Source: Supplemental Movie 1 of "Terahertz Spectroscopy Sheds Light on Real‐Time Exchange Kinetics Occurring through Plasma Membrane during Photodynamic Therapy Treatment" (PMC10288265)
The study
The authors treat confluent monolayers of MDCK1 cells (dog kidney epithelium) with a light-activated photosensitizer, pheophorbide a, either free or encapsulated in PEO-PCL polymer micelles, and compare terahertz spectroscopy with standard assays of plasma membrane permeability.

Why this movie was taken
It is the videomicroscopy assay. Cells were incubated for 30 min with the treatment, lit (2 min on, 2 min off, 2 min on), then placed in 1 µM propidium iodide in an IncuCyte imager. Red is the red fluorescence channel; propidium iodide cannot cross an intact membrane and fluoresces on binding DNA. Four panels: control (no additive), PEO-PCL (empty micelles), pheo (free photosensitizer), pheo-PEO-PCL (photosensitizer in micelles). Presumably all panels were illuminated; the dose is not stated for the movie (1.65 µM in most experiments). Each field is 1.75 x 1.29 mm; scale bar 400 µm. The printed clock runs from 0 to 10 h 45 min; the methods state a frame every 5 min for 4 h, then hourly.

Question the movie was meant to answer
Does red signal in the cells change over time after illumination, and does this differ between the four conditions?

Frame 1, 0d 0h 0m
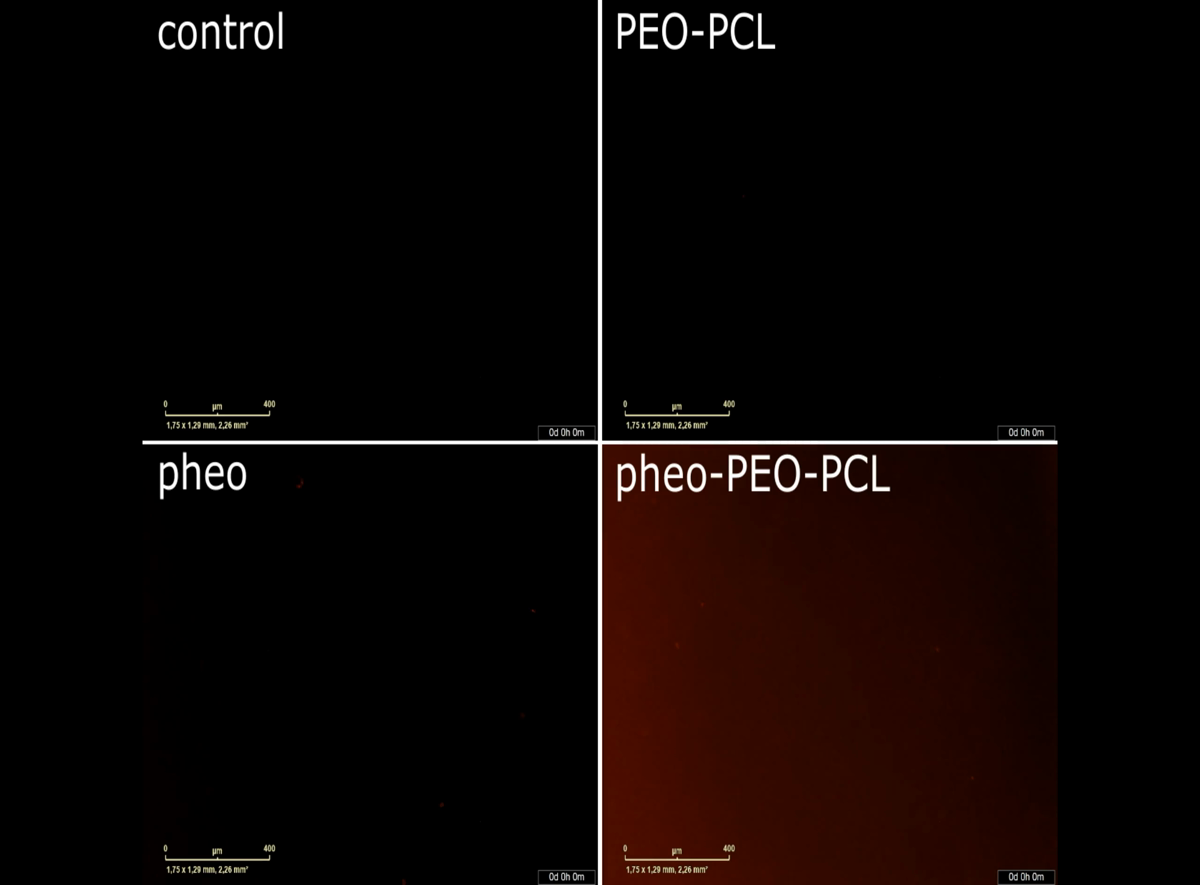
MDCK cells form a kidney epithelial sheet, sealed to one another by junctions, in which each cell's lipid bilayer keeps ions and solutes apart and excludes propidium iodide. Healthy cells are therefore invisible here, and a cell lights up only once its membrane lets the dye through to bind nucleic acids, mostly in the nucleus. Pheophorbide a is a hydrophobic chlorophyll derivative that settles into cell membranes. When lit, it is known to pass energy to oxygen, and the resulting singlet oxygen peroxidises unsaturated lipids within a very short range. The experiment asks whether that damage, begun by a few minutes of light, goes on to permeabilise the cells, and whether micelle delivery changes the outcome.

At the start, nearly all cells in every condition still exclude the dye. The control shows no labelled cells, empty micelles at most one faint spot, and each pheophorbide condition only a handful among what should be thousands of cells; these could be early casualties or cells already dead. Light exposure has thus not caused immediate mass rupture. The haze in pheo-PEO-PCL grades smoothly across the field without nuclear pattern, so it is probably background, perhaps partly pheophorbide's own red fluorescence, rather than permeabilised cells.

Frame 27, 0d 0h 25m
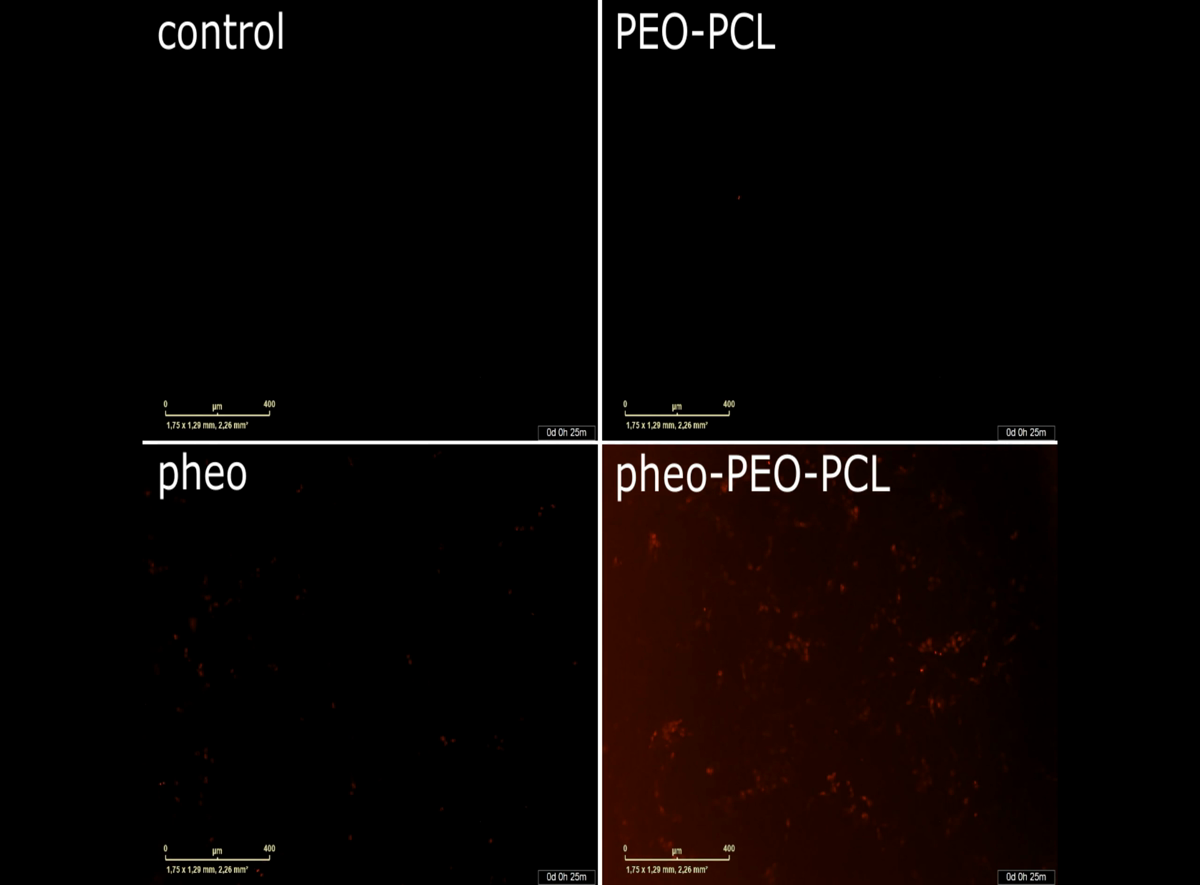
Cells in both pheophorbide conditions are now losing their permeability barrier, minutes after the light went off. In pheo-PEO-PCL, only a few more cells take up propidium iodide by 5 to 10 min. Labelled groups then emerge by 15 min and become brighter and more numerous by 25 min. Free pheophorbide follows with about a quarter as many, in smaller, more scattered groups. The control stays unlabelled. With empty micelles the single labelled object brightens about fivefold, so this looks like one dying cell filling with dye, but no others join it. Neither light (if all were lit) nor polymer alone therefore explains the leak.

The lag suggests that singlet oxygen did not tear membranes open at once. Oxidised lipids probably loosen the bilayer progressively, perhaps through continuing peroxidation or failing ion balance and repair, though slow dye entry could add delay. Leaky cells lie closer together than chance would place them, perhaps because neighbours share photosensitizer uptake or because damage spreads locally; these frames cannot separate the two. Most cells probably still exclude the dye. The haze fades as nuclei light up, supporting its reading as background.

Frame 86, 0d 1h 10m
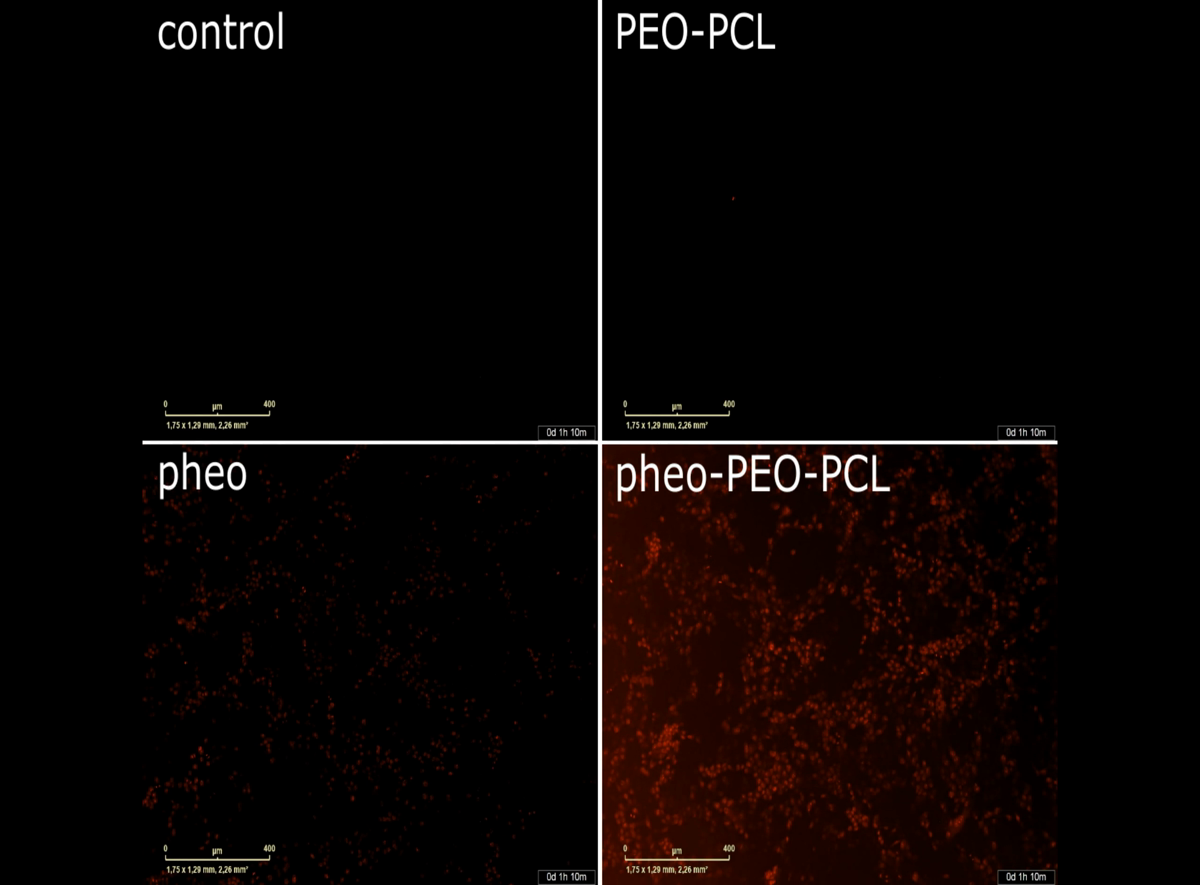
Membrane failure is now spreading through the photosensitized monolayers cell by cell, long after the light went off. Singlet oxygen lasts only microseconds, so this staggered recruitment fits slow secondary failure: lipid peroxidation chains, ion and water imbalance, or ATP loss that leaves pumps and membrane repair unsupported. Cells probably differ in their photosensitizer load and tolerance, and so fail at different times. Repeated imaging light might also add a little excitation.

In pheo-PEO-PCL, the early leaky groups fill in while new groups appear between them, until nuclei labelled by propidium iodide form a broad network. The separate new groups argue against spread from a few foci alone. Unlabelled patches remain, presumably cells still excluding the dye. Free pheophorbide follows the same course with fewer, dimmer nuclei, so micelles probably deliver more active photosensitizer, perhaps by limiting its aggregation. The control and empty micelles are unchanged. Persistent labelling cannot exclude resealing, because the dye can stay on DNA.

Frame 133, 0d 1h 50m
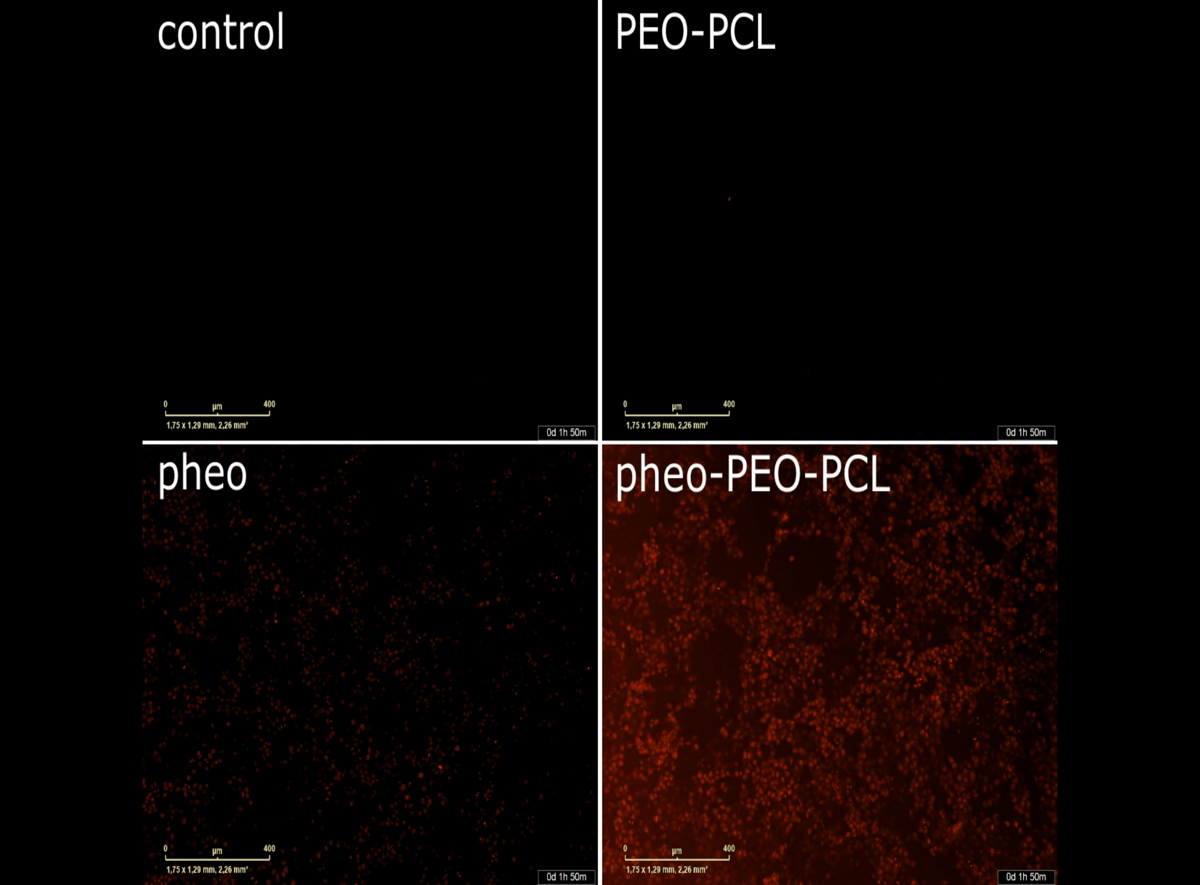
Most of the cells that were still intact in the pheo-PEO-PCL monolayer are now losing their barrier too. Newly labelled nuclei steadily fill the gaps between earlier groups, turning the network into a more continuous sheet. Early nuclei brighten little, so the added signal comes mainly from newly leaky cells. Cells with less photosensitizer or better repair probably just took longer to exhaust their defences, though damage passed between neighbours could also contribute.

This filling-in shows that many earlier dark patches did hold intact cells. A few rounded areas stay dark, one sharply bordered with a single labelled nucleus inside, so my earlier reading may not fit them all. They could be resistant cells, bare substrate, or domes, the fluid-filled blisters MDCK sheets are known to form (PMC10690596), whose raised cells would be out of focus.

Free pheophorbide recruits cells at a similar pace: its nuclei are dimmer but already about three quarters as numerous, so its lag is shortening. The control stays unlabelled, and empty micelles gain only one very faint second object, so their cells keep their barrier.

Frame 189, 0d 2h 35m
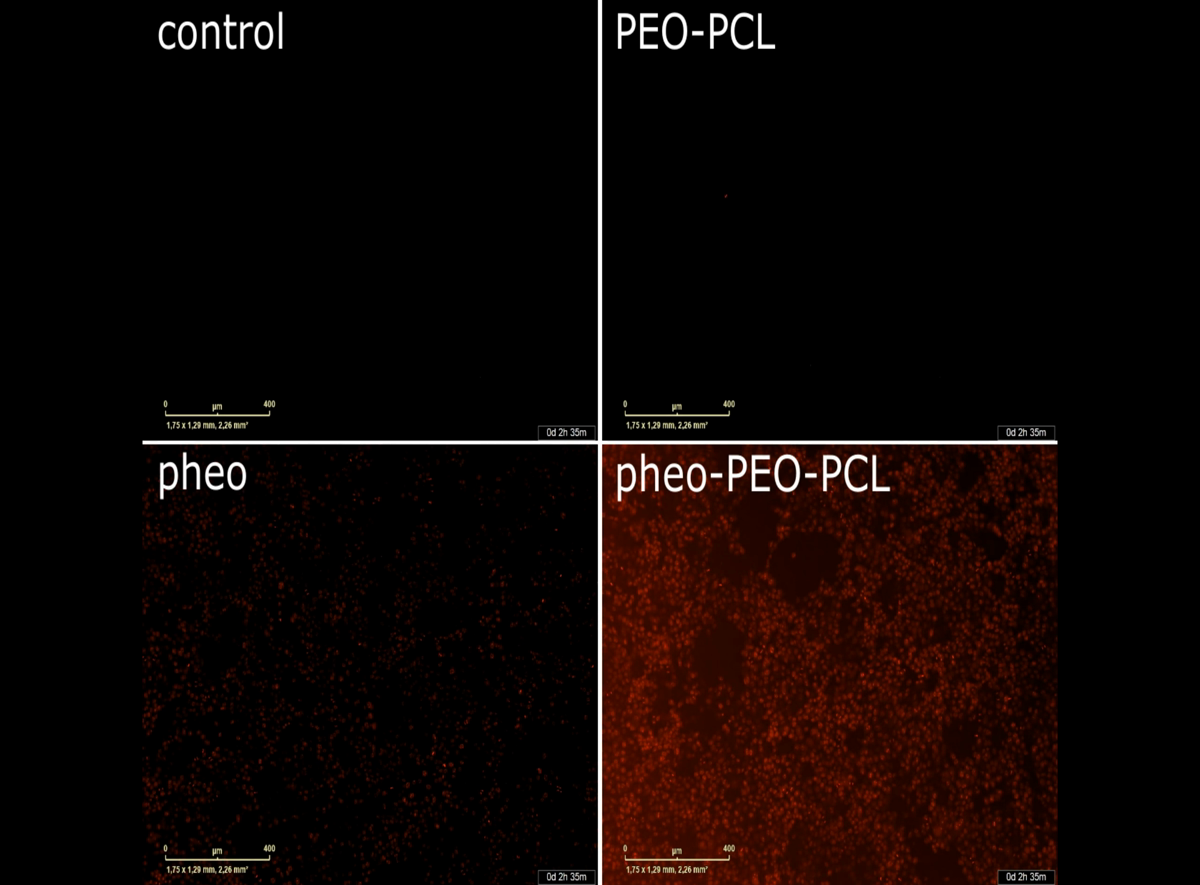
Barrier failure keeps spreading through the pheo-PEO-PCL monolayer, as late-failing cells label with propidium iodide and close many of the remaining gaps between nuclei. Recruitment is slowing, more clearly after about 2 h, probably because fewer intact cells remain. Nuclei that labelled before about 1 h 30 min now look similarly bright, as expected if each cell's signal plateaus once its accessible nucleic acid is stained. The newest are still dimmer, so each cell probably takes tens of minutes to fill.

A few dark areas persist and stand out more sharply, with labelled nuclei right up to their edges. A cluster of merely tougher cells should probably have a ragged edge that erodes, so cell-free gaps or out-of-focus domes now seem likelier there.

Free pheophorbide cells are also failing across the whole field, adding almost as many labelled nuclei in these 45 minutes (about a fifth more) as the micelle condition does. Their nuclei remain dimmer, but at more than three quarters of the micelle count they are no longer sparse, which fits the same process running later. Control and empty-micelle cells keep excluding the dye.

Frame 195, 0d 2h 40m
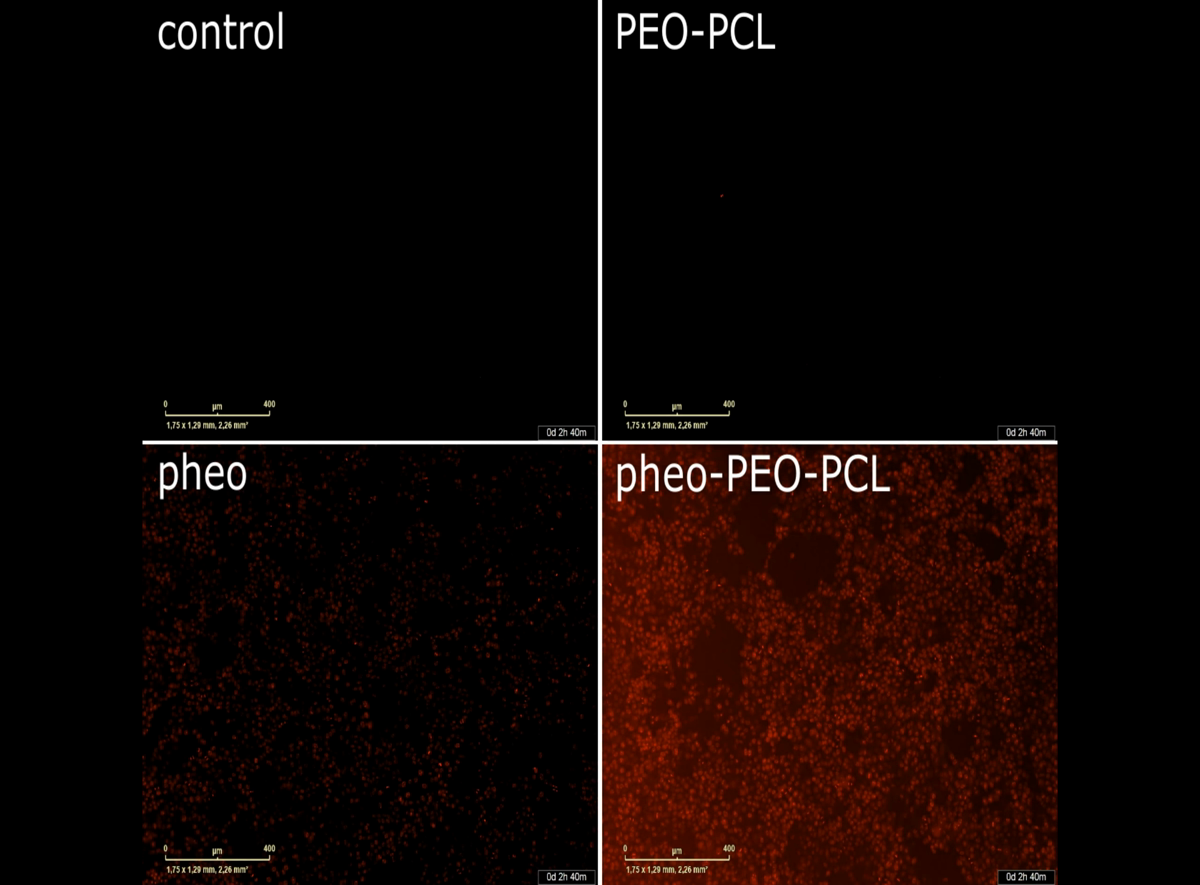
Membrane failure in the pheo-PEO-PCL monolayer continues slowly. Over these five minutes only scattered single cells newly take up propidium iodide, where early on a similar interval revealed whole leaky groups. That fits a shrinking pool of intact cells, though it does not prove that few remain. Nuclei and the dark areas brighten together by roughly 10 to 20%, and both pheophorbide wells and the object in empty micelles brighten at the same moment, so this is an imaging step rather than a burst of dye entry.

The permeabilised cells stay in place, with no visible loss of labelled nuclei from the sheet, so barrier failure has not yet led to obvious detachment. The dark areas keep their outlines, and the lone labelled nucleus remains inside one of them, which still cannot separate cell-free gaps from domes.

More free pheophorbide nuclei become visible too, but the brightness step lifts dim nuclei into view, so I cannot tell how many cells failed just now. Control and empty-micelle cells still exclude the dye.

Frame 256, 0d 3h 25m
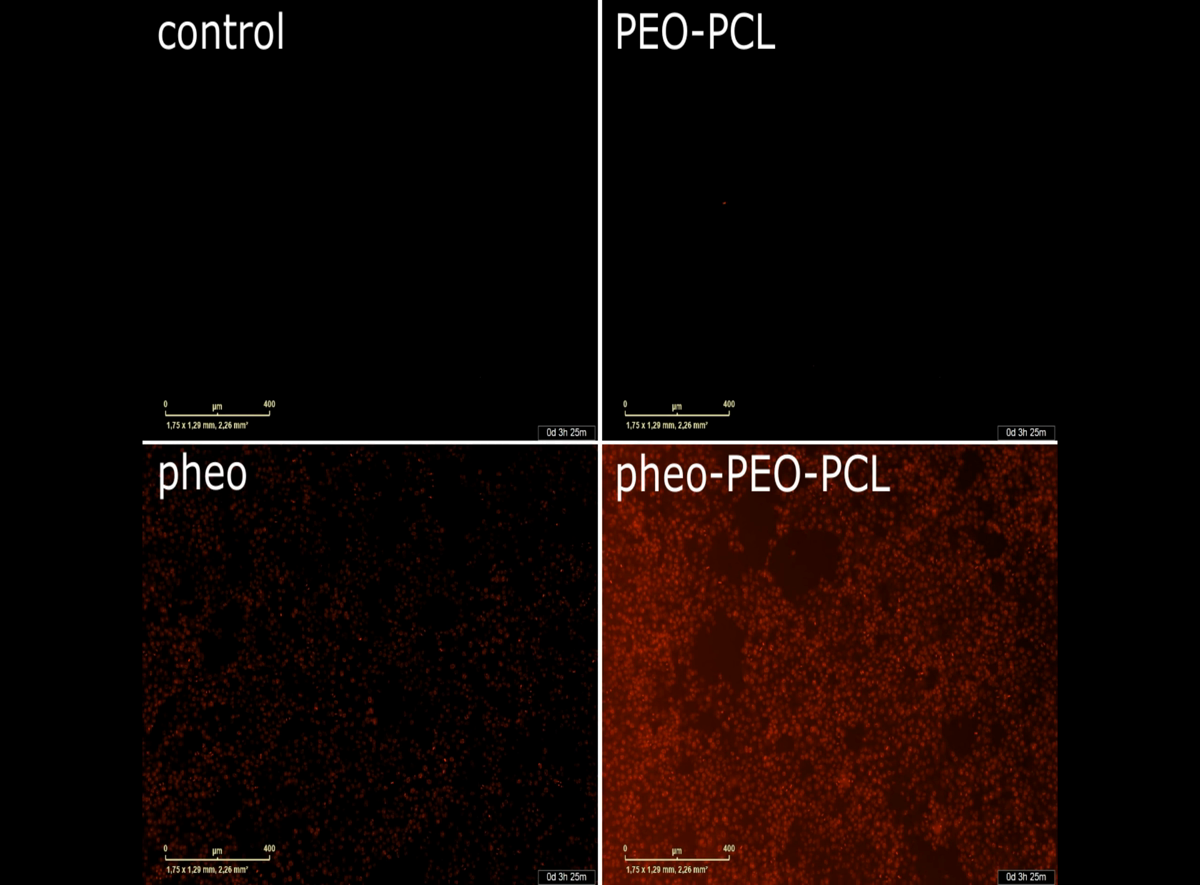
The pheo-PEO-PCL monolayer is in a slow tail of membrane failure: over 45 minutes, remaining intact cells between already labelled neighbours gradually admit propidium iodide, raising the labelled count by about an eighth. Some of these late cells lie along the margin of a large dark area, which now has a more complete rim of labelled nuclei. That margin therefore held intact cells, while the unchanged core still fits a cell-free gap or dome. These stragglers probably took up less photosensitizer or repaired longer. Labelled nuclei remain in place, so there is still no obvious detachment.

Free pheophorbide cells fail at least as fast over the same time, with about a sixth more labelled nuclei, and now reach roughly 85% of the micelle count in an equal area. The injury from free photosensitizer is therefore catching up, not staying confined to a minority. Rounded unlabelled areas become easier to see among the nuclei, so such areas are probably not peculiar to micelle delivery, though here they could also be surviving cells. Control and empty-micelle cells keep their barrier.

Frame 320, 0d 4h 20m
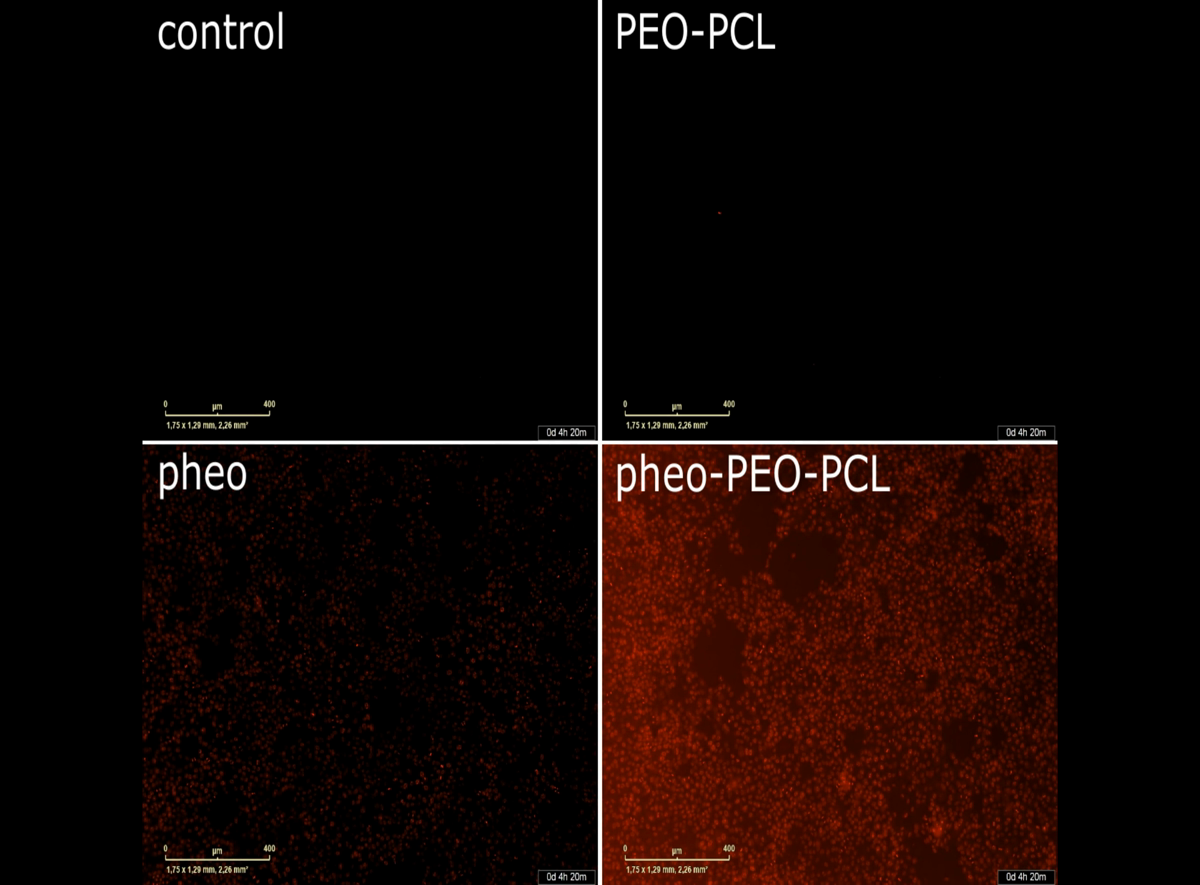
The pheo-PEO-PCL monolayer is approaching a plateau: nearly all its visible cells have lost their barrier, so few remain to add signal. Over 55 minutes, stragglers raise the labelled count by only about 6% and brighten as they fill, while earlier nuclei hold nearly steady, as expected if their accessible DNA is already stained. The dead sheet stays attached, probably because matrix contacts and cytoskeleton outlast the membrane barrier.

The large dark areas keep their outlines and the single nucleus. MDCK domes depend on fluid pumped by the cells (PMC10690596) and on a sealed epithelium, so after hours of leakage they should deflate and bring labelled nuclei into focus. Their persistence makes my dome reading less likely and favours cell-free gaps, although resistant cells are not strictly excluded.

Free pheophorbide cells keep failing a little faster, adding about 9%, and labelled nuclei now cover most of their sheet at nearly 90% of the micelle density. They stay dimmer, but the difference between treatments now looks more like timing than the number of cells lost. Control and empty-micelle cells still exclude the dye.

